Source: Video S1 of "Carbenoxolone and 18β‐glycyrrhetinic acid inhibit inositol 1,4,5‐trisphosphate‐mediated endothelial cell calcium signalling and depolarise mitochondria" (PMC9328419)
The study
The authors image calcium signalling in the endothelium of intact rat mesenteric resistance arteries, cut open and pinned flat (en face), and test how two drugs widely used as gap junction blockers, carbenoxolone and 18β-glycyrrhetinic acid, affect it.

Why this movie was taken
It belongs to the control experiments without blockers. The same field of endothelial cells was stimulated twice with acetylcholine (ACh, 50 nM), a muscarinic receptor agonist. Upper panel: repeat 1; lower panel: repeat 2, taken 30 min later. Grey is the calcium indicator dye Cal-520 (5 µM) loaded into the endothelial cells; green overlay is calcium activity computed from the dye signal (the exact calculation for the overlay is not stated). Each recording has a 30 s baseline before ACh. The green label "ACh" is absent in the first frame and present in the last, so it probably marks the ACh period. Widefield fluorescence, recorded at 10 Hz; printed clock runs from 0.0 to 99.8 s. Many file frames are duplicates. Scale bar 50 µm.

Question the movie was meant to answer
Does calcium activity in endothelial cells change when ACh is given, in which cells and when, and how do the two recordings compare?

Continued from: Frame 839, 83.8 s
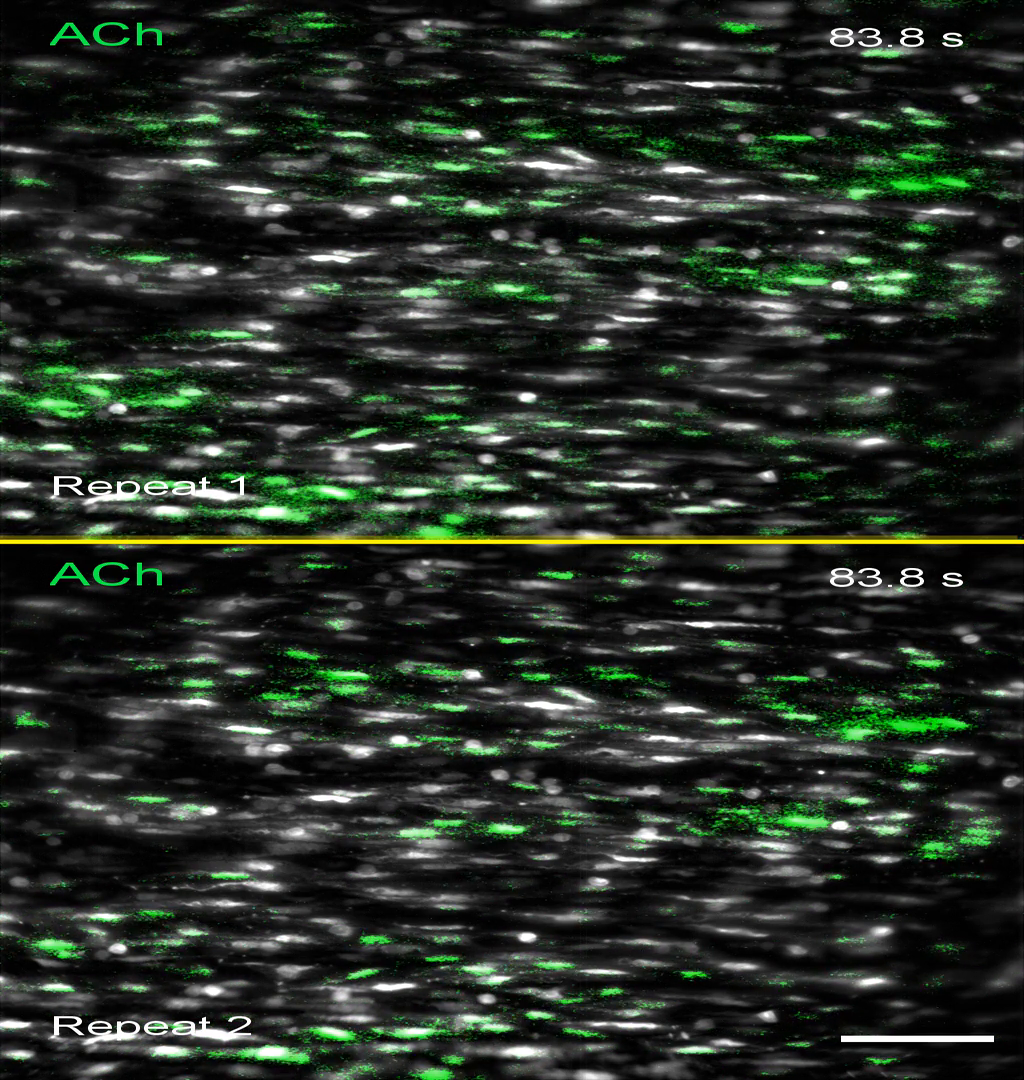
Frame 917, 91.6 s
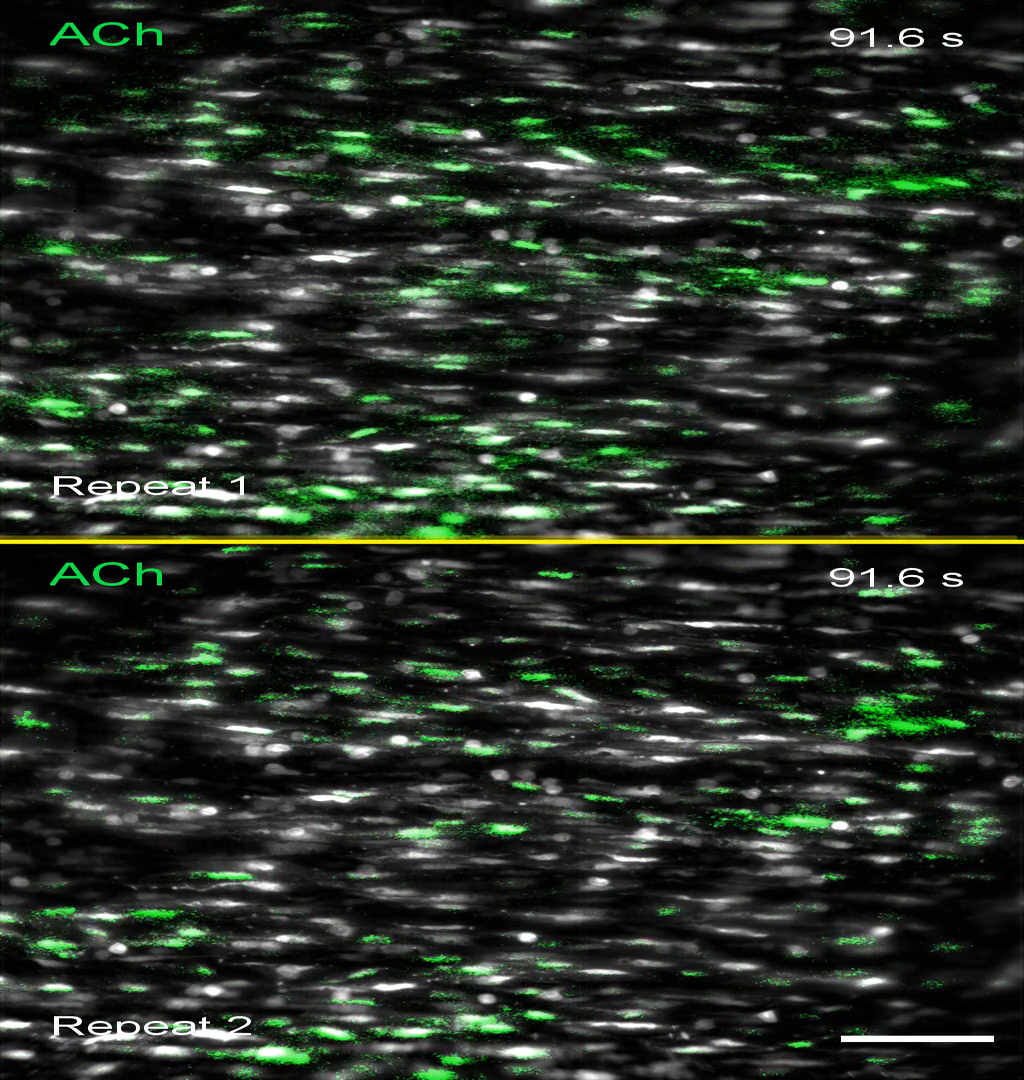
The endothelium is still cycling under ACh, with regions passing through active phases at different times. In repeat 1, the upper-left group strengthens again by 90.4 to 91.6 s, about 13 s after its 77.6 s peak. This fourth recurrence supports a local release-and-refill cycle, in which IP3 receptors recover and pumps reload the store. In repeat 2, the matching area peaks around 85 to 86 s and then fades, while cells further left strengthen by 91.6 s. That could be spread along the layer or neighbours cycling out of step.

The lower-left group in repeat 1 thins over the interval, but one cell near the edge stays strong. In repeat 2 the same cell is joined by neighbours by 91.6 s, so the two repeats share the site but not its phase. A cell in this group can thus stay active while those around it change, which argues against tight synchrony.

In repeat 1, lower-middle cells activate by 91.6 s as a right-hand group fades. The response therefore moves among regions rather than simply running down.

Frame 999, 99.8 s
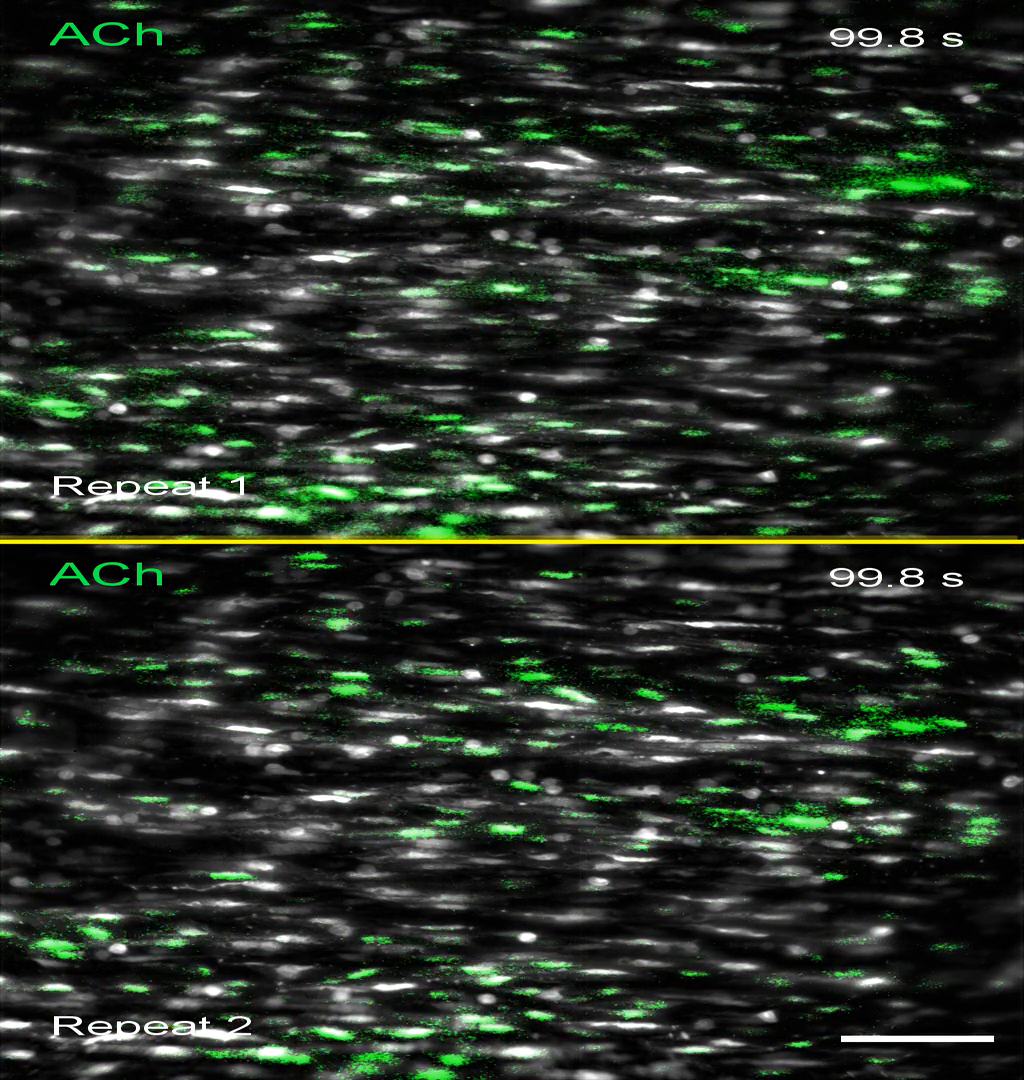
The endothelium ends the recording still cycling under ACh. In repeat 2, the right-of-centre group expands to about 95 s, then contracts. Above it, activity shifts rightward along a slanting row of cells, peaking at about 95 s, then 97 s, until a cell near the upper-right group is strongly active by 99.8 s. The same cells did not fire in that order in earlier rounds, so staggered release by neighbours explains the sequence better than a fixed route of spread. In repeat 1, the upper-right group strengthens and the lower-left group rebuilds to about 96 s.

The repeats end out of phase: the upper-left pair active in repeat 1 at 91.6 s is strong in repeat 2 at 99.8 s. The set of responsive sites is thus better conserved than their timing, probably because receptors, IP3 sensitivity and stores persist while each cycle's start varies.

ACh therefore evoked widespread, repeated activity in many shared cells both times. Neither recording ran down, but repeat 2 covered less of the field throughout, about half as much at the first peak and two thirds at the end. Much of that gap is diffuse signal around cells, as numbers of active cells end similar. Coupling's role remains unresolved here.

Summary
The endothelium senses ACh and tells the underlying muscle to relax. Other work shows M3 receptors driving IP3-mediated calcium release, which promotes nitric oxide synthesis and hyperpolarization. Here, no cell showed activity during the first 33 s of either repeat. A few scattered cells in repeat 1 became active from 33.2 s, just before the label at 35.0 s, and dozens in both repeats by 37.2 s. Clusters and rows filled in, and simultaneous activity peaked at about 40 s, with the left-middle group following by 41 to 42 s. A typical cell's first rise lasted 3 to 4 s at half height. Activity then fell to a low at about 46 s (repeat 2) and 48 to 49 s (repeat 1) although ACh was still marked, and rebuilt slowly as unsynchronized cycles to 99.8 s. Release limited by IP3-receptor inhibition and store depletion, then recovery and refilling, probably explains the cycles. Gap-junction spread and neighbours of graded sensitivity both remain possible explanations for the clusters.

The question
Yes, calcium activity changes with ACh: the overlay is absent at baseline and covers about 29% of the field in repeat 1 and 16% in repeat 2 near 40 s. Responders are scattered cells and clusters, about 54% and 47% of the cells measured in the first response; about 90% of those responding in repeat 2 also did in repeat 1. Their order of onset is well conserved overall, with no general delay, but local groups run up to about 2 s early or late, and later cycles are out of phase. Repeat 2 covers less of the field throughout, partly because repeat 1 has more diffuse signal around cells; neither recording runs down. Three limits apply. The grey cells are one still picture used in both panels, so they report no calcium change and no tissue stability. The overlay barely shows on the brightest cells, which cannot be called inactive. The overlay's calculation is unknown, and in the companion recording with caged IP3 instead of ACh it also grew slowly late on, so its slow growth here may be partly drift.

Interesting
1. Many cells pulse repeatedly. An upper-left pair in repeat 1 fired at about 52 to 54, 64 to 66, 78 and 92 to 94 s. In 42 cells pulsing in both repeats, the interval was typically 14.6 s, then 13.0 s, and cells slow in one repeat tended to be slow in the other (rank correlation 0.65), although phase was not kept. Pace may therefore be a cell property, set by receptor number, IP3 metabolism or store refilling. I am fairly sure of the pattern, less of the mechanism. Single-cell Cal-520 traces with SERCA inhibition or calcium-free solution would test it.

2. The left-middle group started from the same cell in both repeats, about 0.6 s later in repeat 2, but the followers joined in a different order. Left of centre, touching cells fired several seconds apart. This weakens a fixed route of spread without excluding gap junctions. Uncaging IP3 in one cell, with selective connexin disruption, would test it.

3. Sustained and pulsing cells sit side by side in the lower left of both repeats, so local coupling does not impose one rhythm. In other arterial endothelium, ACh-sensitive cells cluster where M3 receptors are denser [PMC4836367]. ACh dose series on the same cells, followed by M3 mapping, would show whether receptor density also sets the mode of response.

